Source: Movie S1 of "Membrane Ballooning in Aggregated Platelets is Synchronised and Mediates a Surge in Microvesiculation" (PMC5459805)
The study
The authors film living human platelets by spinning-disc confocal microscopy as they adhere and aggregate on coated glass-bottom dishes. They follow cytosolic calcium, membrane shape and exposure of the lipid phosphatidylserine on the cell surface, and test which signals between platelets influence these.

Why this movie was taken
It is part of the basic description of one aggregate forming on collagen, with no inhibitor reported. Platelets are in platelet-rich plasma from a healthy donor, with calcium added back after citrate anticoagulation, at 25 °C without flow. Green is Fluo-4, a calcium indicator loaded into the platelets (brighter when calcium rises). Red is Alexa568-annexin-V, which binds phosphatidylserine exposed on the outer surface; overlap looks yellow or orange. Single merged panel. Scale bar 2 µm. The frame interval and total duration are not given in the text, and no clock is visible in the frames; whether each frame is a single plane or a projection is also not stated.

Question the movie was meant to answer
How do calcium signal, membrane shape and phosphatidylserine exposure of individual platelets change over time and position as an aggregate forms on collagen?

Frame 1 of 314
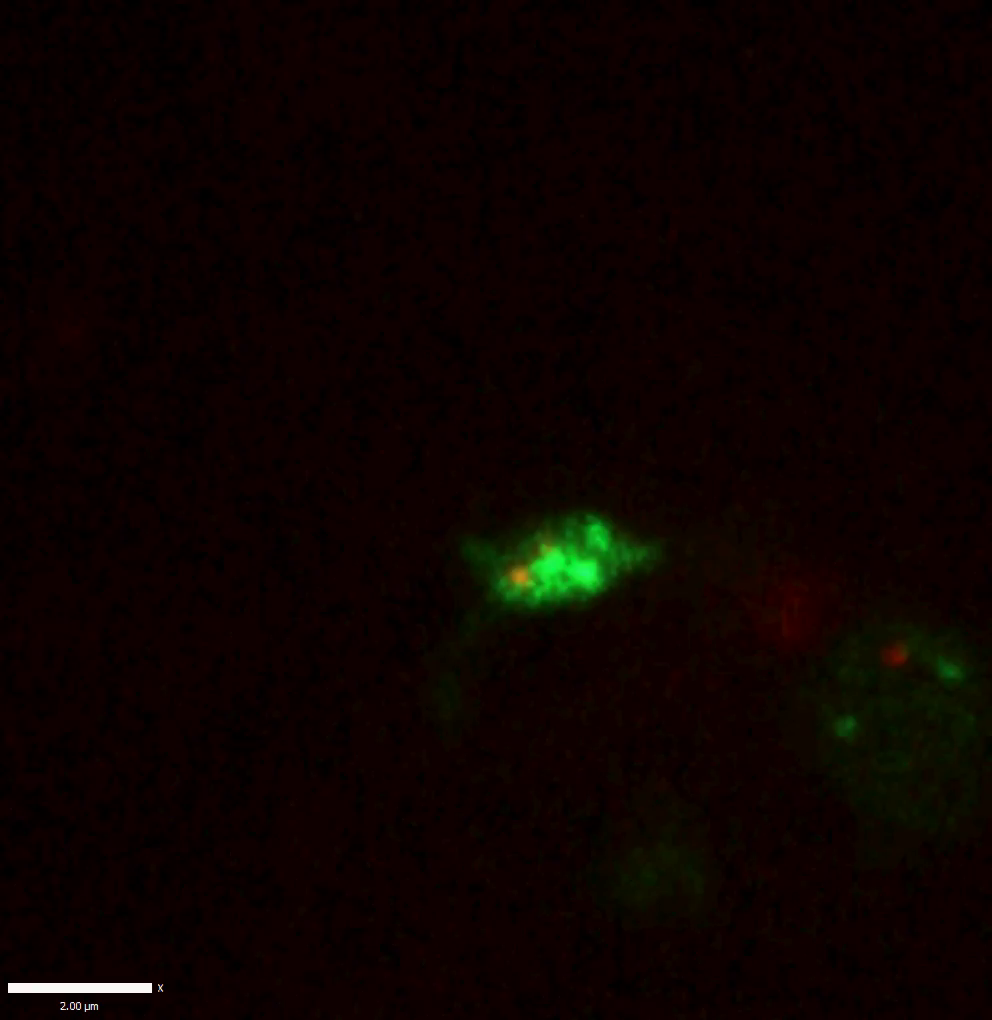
Platelets are anucleate cell fragments that turn collagen contact into adhesion, secretion and, in some of them, a procoagulant surface. From other work, collagen clusters the receptor GPVI, PLCγ2 produces IP3, and calcium leaves internal stores and then enters from outside. That calcium drives shape change and the release of ADP and thromboxane, which recruit neighbours, while integrin αIIbβ3 binds platelets together. High, sustained calcium can activate the scramblase TMEM16F, which brings phosphatidylserine to the outer surface, where clotting factor complexes assemble. The movie asks which platelets take which of these paths, and when, as they join an aggregate.

At the start there is no clear aggregate. One platelet seems already activated: its Fluo-4 signal is far stronger than its neighbours', and its body, nearly 3 µm long, tapers into pointed extensions, as expected of an adherent platelet changing shape. A rounder neighbour is dim apart from two puncta, so it is probably closer to rest; the puncta may be dye trapped in organelles rather than cytosolic calcium. A fainter platelet nearby probably lies out of focus. Annexin-V marks only small spots, one on the bright platelet and one on the round neighbour. These could be local exposure or attached microvesicles; neither platelet shows phosphatidylserine across its surface yet.

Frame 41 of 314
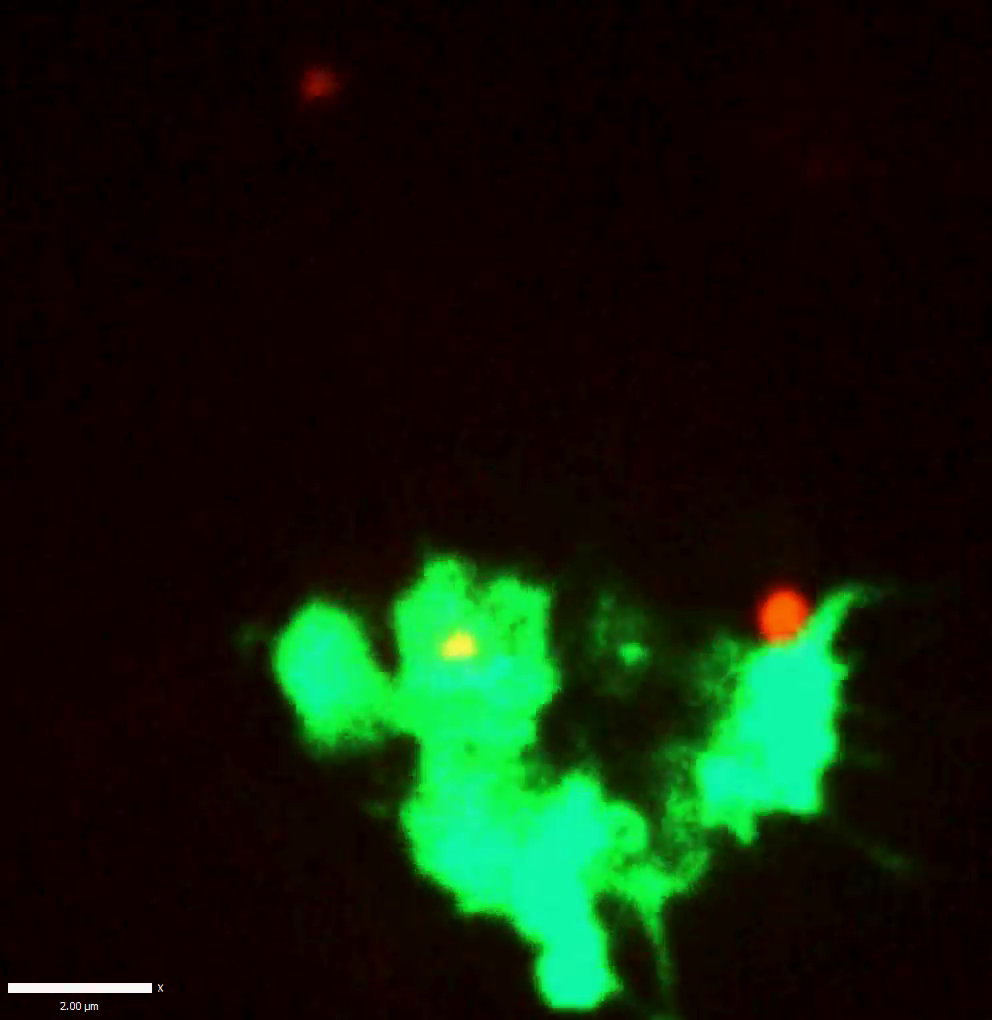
Activation is spreading from the first platelet to its neighbours, and an aggregate is being built by recruitment. The founder spiked, dimmed for a frame, then stayed saturated with Fluo-4 from frame 6 as a compact cluster formed around it. Dim platelets then appeared below, brightened and merged into a chain. The round neighbour answered differently, with a train of separate calcium spikes. It fired strongly while still round (frame 26), fell within one frame, saturated again as it burst into pointed projections (frame 30), and spiked at frames 33, 35 and 39–41 while narrowing into an angular body with thin filopodia. Shape change therefore followed its first spike, and repeated store release and re-uptake probably drive the train. Local ADP and thromboxane fit this sequence, though its own collagen contact could also explain it.

The oldest part of the aggregate has since dimmed below the newer platelets, suggesting that calcium there is being pumped out or that entry is falling.

Annexin-V remains a small persistent spot on the founder region, so high calcium has not yet brought widespread phosphatidylserine exposure. The strongly labelled sphere, about 0.7 µm wide and lacking Fluo-4, was there before the neighbour activated and touched it; it is probably a microvesicle or platelet remnant.

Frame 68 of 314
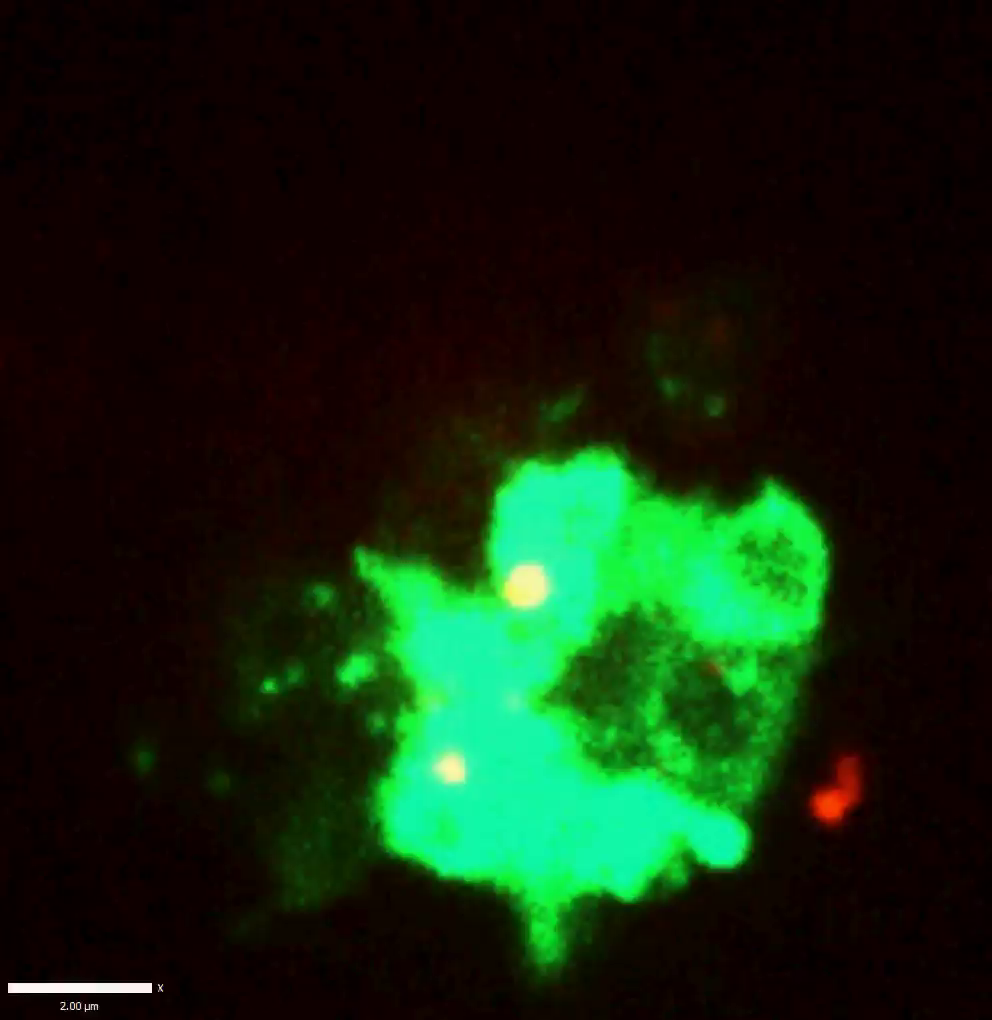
Calcium handling has diverged within the aggregate after a brief shared peak. At frame 43 the founder, chain, left platelet and right neighbour are high together, with about two-thirds of the labelled area near saturation; within two frames the left and right platelets fall while the chain stays high. Secreted ADP or thromboxane could align them, as could contact. The founder takes part, so its earlier decline was not a lasting shutdown.

The focal plane then probably moves up from the glass by frames 46–47: the filopodia, the neighbour's annexin-V sphere and the founder's spot fade together as rounded bodies, puncta and a chain spot appear. The sphere therefore need not have left, and the neighbour's rounder outline is not evidence of spreading. In this layer the right neighbour rises and falls several times around a dark centre between frames 57 and 68, while the core stays high. Repeated IP3-driven release and re-uptake by SERCA and plasma-membrane pumps probably underlie this. The left platelet stays dim apart from puncta, which supports dye trapped in organelles.

Recruitment continues: a platelet arriving at the top was moderately bright, joined the founder, then saturated, and another beside it followed.

An annexin-V body about 0.5 µm wide appears at the top platelet's junction and strengthens, as a docking microvesicle would. A faint haze builds over the upper aggregate, perhaps exposed membrane above this plane.

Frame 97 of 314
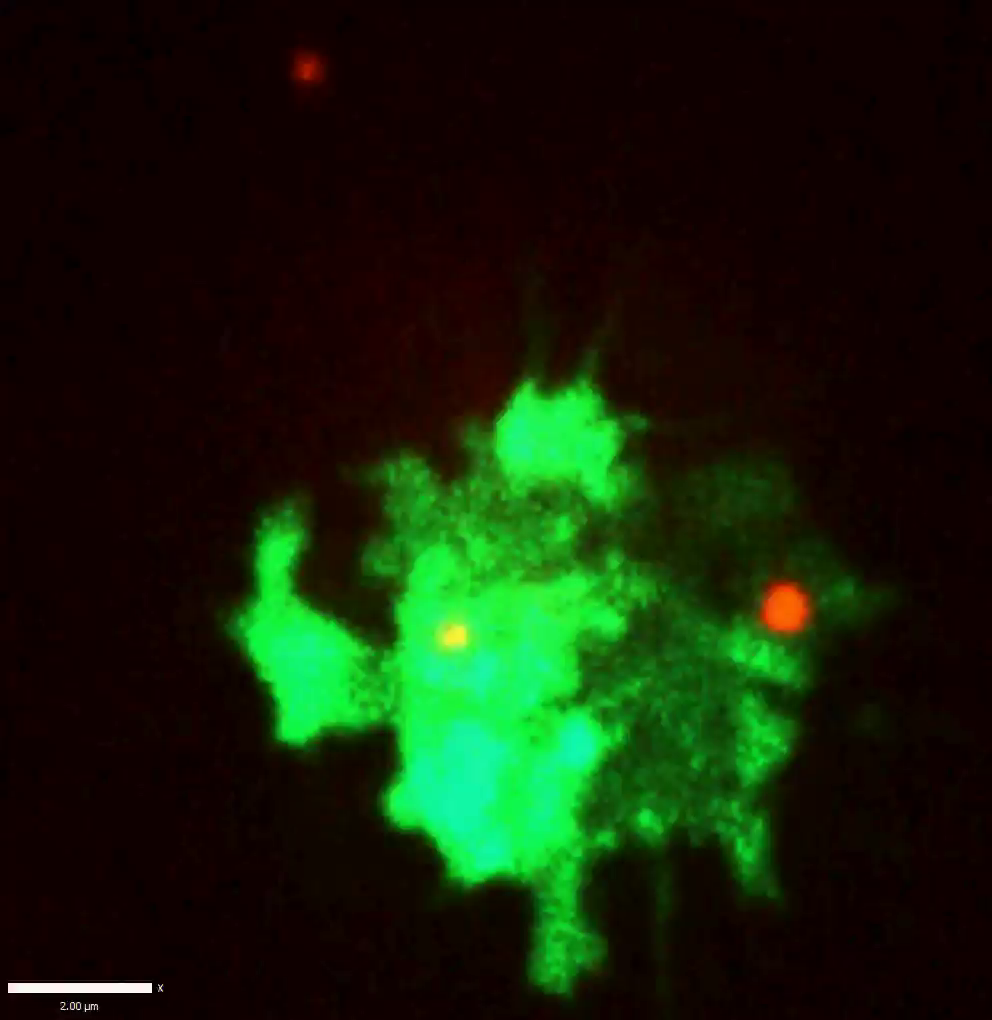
Calcium spikes dominate the edge of the aggregate while the lower core holds its plateau. The right neighbour rises around its dark centre, extends a point and falls again, and a second ring-shaped platelet beside it fires separately. Around frames 89–92 much of the right and upper aggregate brightens together, which suggests that a shared signal such as ADP or thromboxane sometimes aligns separate release and re-uptake cycles. The recently joined top platelet soon dropped, so its saturation was temporary. The left platelet, long quiet, flickers weakly near frame 78.

Between frames 92 and 93 the plane drops back toward the glass: the 0.7 µm annexin-V sphere reappears at its old place beside the right platelet, the founder's spot returns, and the junction and chain spots vanish. The sphere had therefore probably stayed attached, and the sudden dimming of the core and right side, the angular left platelet and the newly visible filopodia largely reflect a different layer. Within this glass-side layer the left platelet brightens further from frame 93 to 97 and the right edge spikes, so those calcium changes are probably real.

Annexin-V covers no platelet in focus, but a broad haze over the upper aggregate strengthened in the upper layer and weakened as the plane dropped, as expected if a phosphatidylserine-exposing body lies above. A labelled body about 2 µm wide, lacking Fluo-4, drifted past, probably a procoagulant platelet or remnant from elsewhere.

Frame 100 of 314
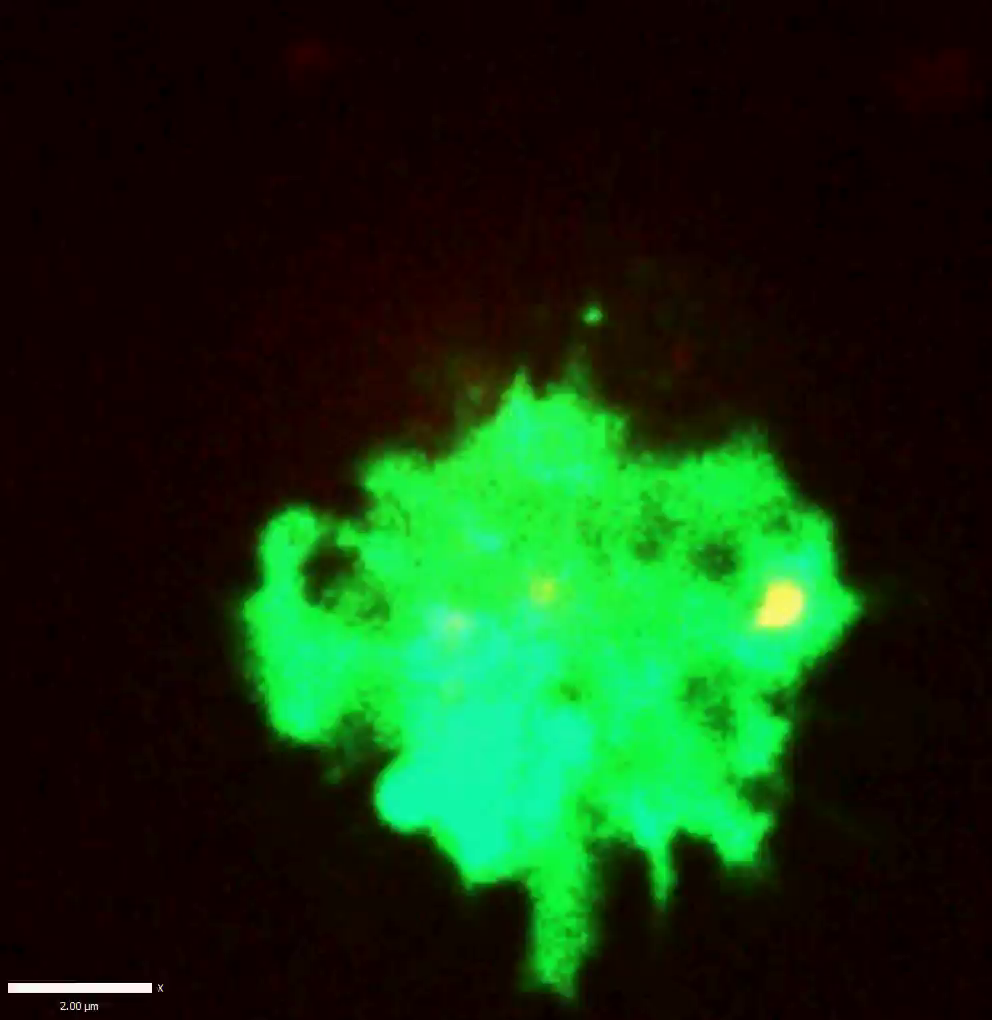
Much of the aggregate has again raised calcium together, echoing the earlier shared peak. The right-edge platelet fires alone and falls back first. As it falls, the upper and left platelets brighten and patches spread through the dim right-hand platelets. Then the right side and top join the core, with about four-fifths of the labelled area strongly Fluo-4-positive, while the surrounding medium stays dark. Secreted ADP or thromboxane could push platelets that have refilled their stores past threshold together, though direct contact signalling is also possible. The plane is rising at this last step, because the founder's annexin-V spot fades as a central spot begins to return, so crossing thicker cytoplasm may exaggerate the surge. The rise one frame earlier, when the glass-side sphere was still sharp, is the better evidence that calcium really climbed. Small dark patches within the right side may be organelles or gaps.

The lower core is the brightest region throughout, so its calcium plateau continues.

The annexin-V sphere changes its apparent tint only when Fluo-4 rises around it, which is not new phosphatidylserine exposure. No platelet in focus is labelled across its surface, so this calcium surge has not yet produced broad exposure in this layer.

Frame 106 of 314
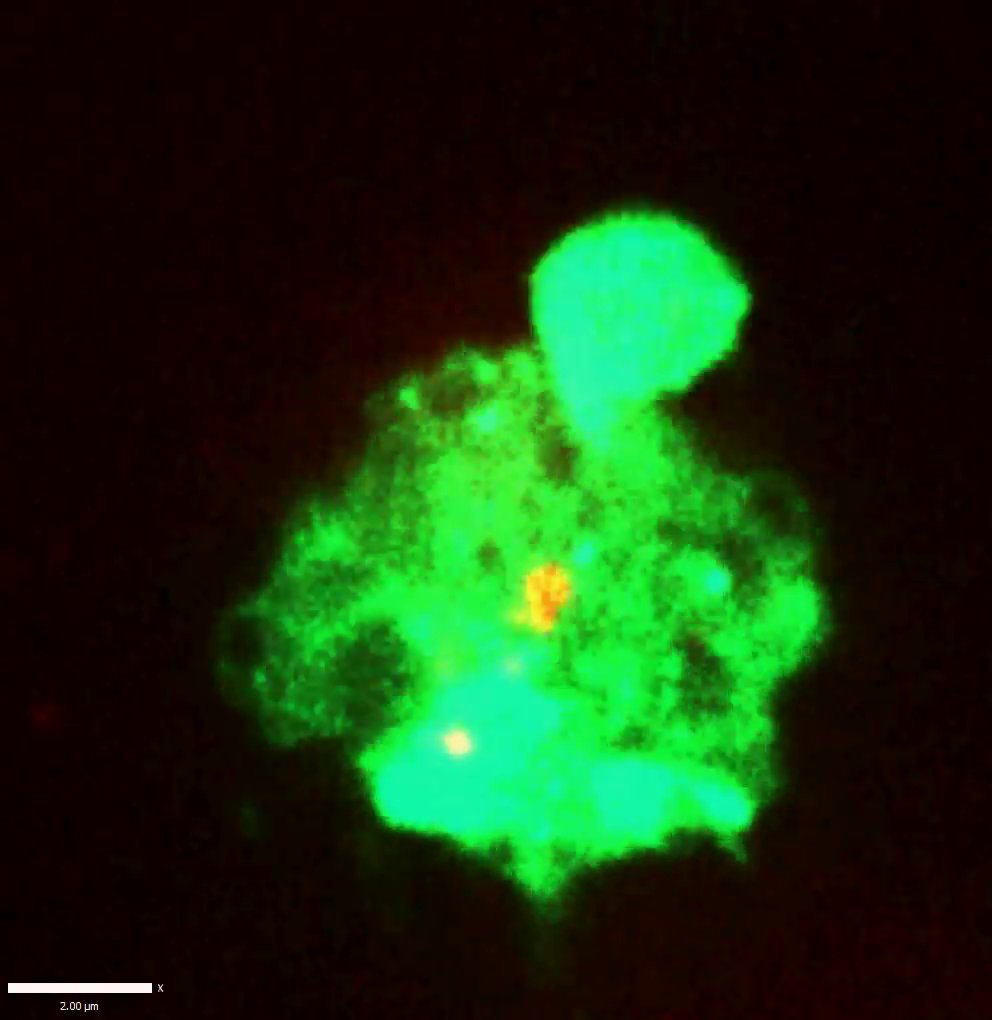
A nearly resting platelet at the top has just risen to very high calcium, the sharpest single-platelet response in this interval. It had sat beside the aggregate for about forty frames, showing as a faint round outline with a few puncta whenever this layer was in view, then saturated with Fluo-4 within one frame, its body about 3 µm wide tapering into the aggregate. The long delay despite proximity suggests that secreted agonists or new adhesive contact crossed a threshold, with store release probably amplified by calcium entry.

The shared calcium rise was brief. Afterwards the right side brightened first, then the top and left, before the latter two fell again, while the lower core stayed high. The thick process below disappears as the plane continues to climb, so retraction cannot be separated from focus.

The central annexin-V spot is back at about 0.65 µm, the size it had before it left the plane, and then shows a second lobe, reaching about 0.9 µm, while the lower-core spot brightens and the right-edge sphere fades. These linked changes favour the plane rising through clustered microvesicles over growing exposure. The haze over the upper aggregate is also stronger here, which fits an exposing body above. The newly saturated platelet shows no surface labelling.

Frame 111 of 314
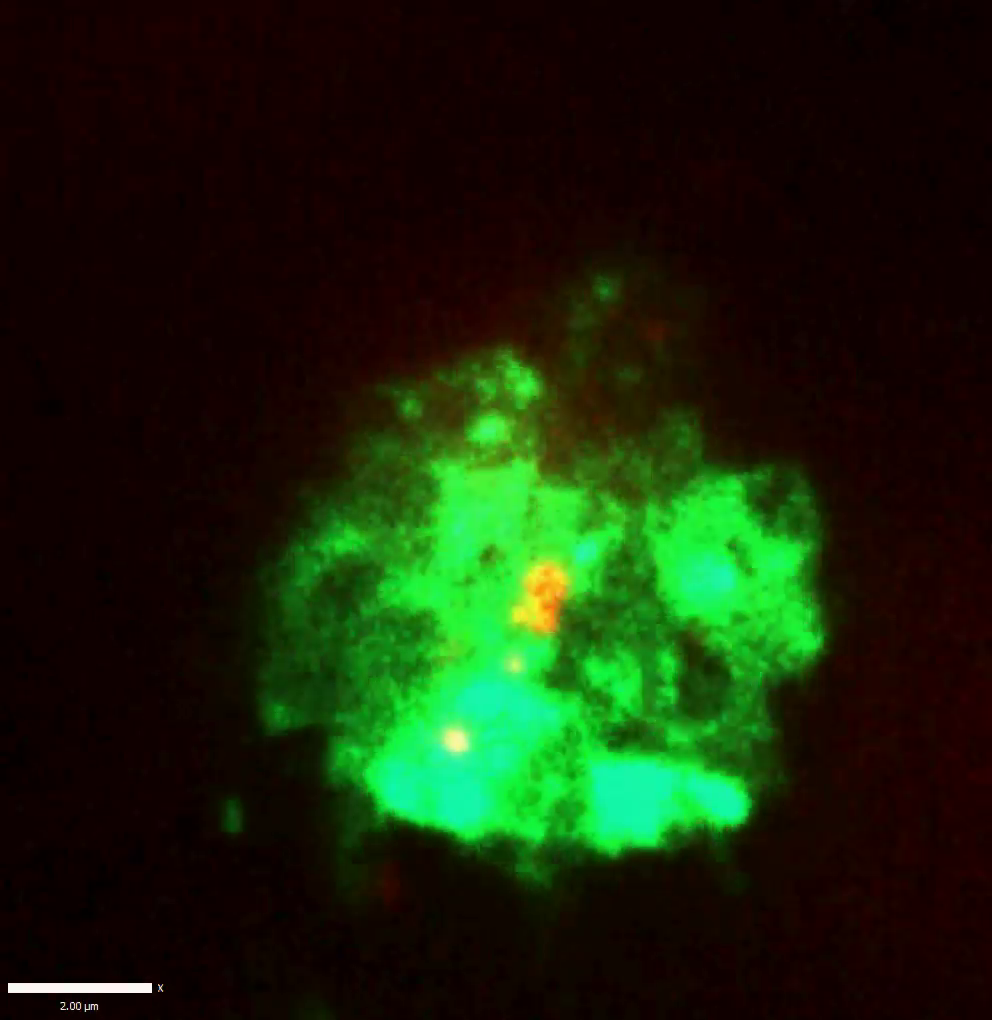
The top platelet's huge calcium rise is a single spike. Its Fluo-4 collapsed within one frame while its round outline and puncta stayed visible, so the first drop is not loss of focus. Rapid clearance by SERCA and plasma-membrane pumps, with little sustained entry, would explain it. Its later fading to puncta could be further clearance or drift out of focus.

Firing then shifts around the aggregate: the top-left and left platelets brighten first, the right side peaks two frames later, and then most of it falls, leaving its upper part bright. Secreted agonists may link these spikes, but no clear wave travels between them. The left platelet pulled in its outer edge, probably by actomyosin contraction.

The lower core now shows two high-calcium zones separated by a dimmer strip, suggesting that its platelets regulate calcium separately.

The central annexin-V patch stayed about 0.9 µm and did not spread, which favours clustered microvesicles or confined exposure. The broad haze over the upper aggregate persists, so an exposing body probably still lies above this layer.

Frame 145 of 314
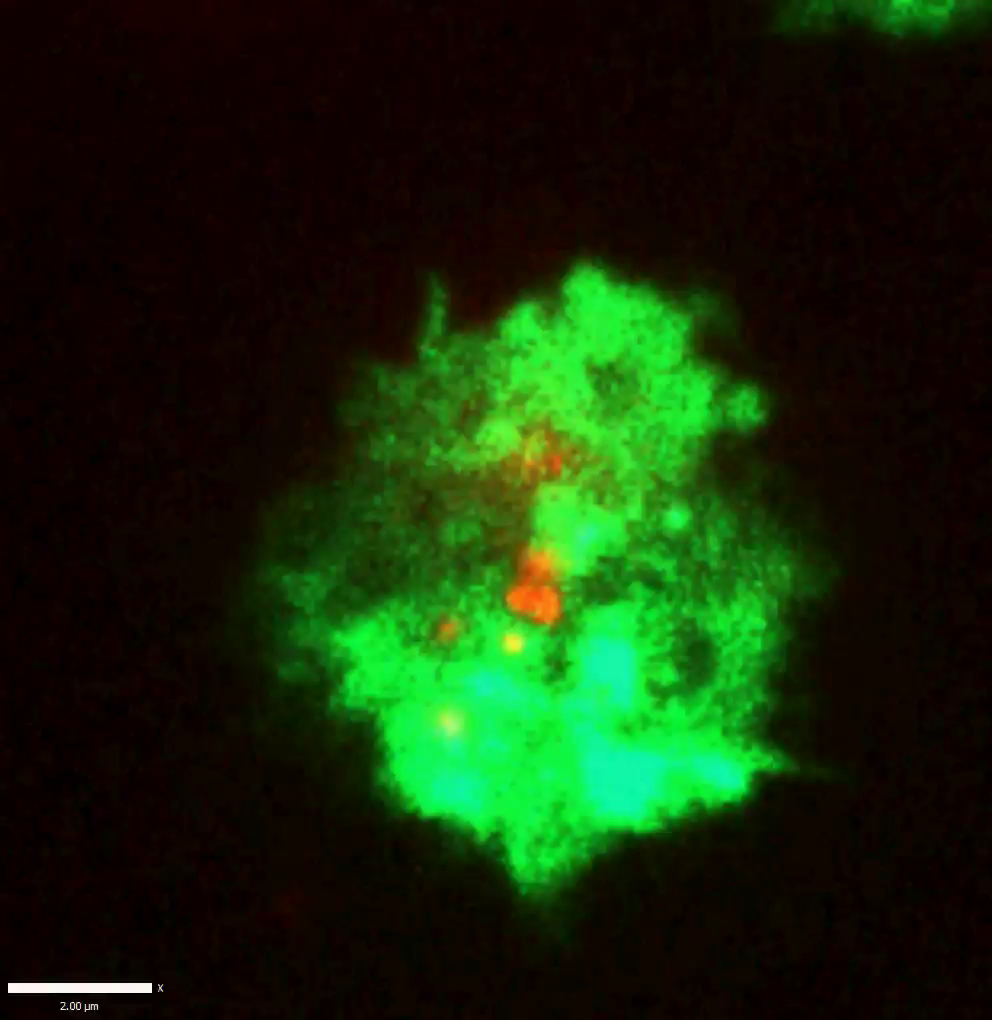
The aggregate now has lasting high calcium in its lower core and repeated spikes elsewhere. The right side holds strong Fluo-4 around a dark centre, saturates, then falls sharply by the current frame. The top platelet fired several times on the way: weakly near frame 114, almost to saturation for a single frame at 130, again at 137, and now in a stronger rise from frame 144. It broadened against the aggregate between spikes, so its earlier fading did not mean it had left. Repeated firing suggests that pumps refill its stores, leaving it responsive to agonists or contact. The upper-left platelet also spiked (frames 133 and 141). The left platelets mostly stay low, with brief flashes at their lower edge.

Filopodia at the top left and lower right, and a broadening point below, show that actin remodelling continues.

The central annexin-V patch resolves into a stable cluster of rounded bodies, which favours attached microvesicles or small membrane blebs; its tint changes largely because Fluo-4 falls around it. The haze over the upper junction has sharpened since about frame 115, when the lower-core spot faded, so exposed membrane above is probably nearer focus rather than newly exposed. The spiking top platelet remains largely unlabelled. Another Fluo-4-positive platelet or aggregate has appeared nearby, still separate.

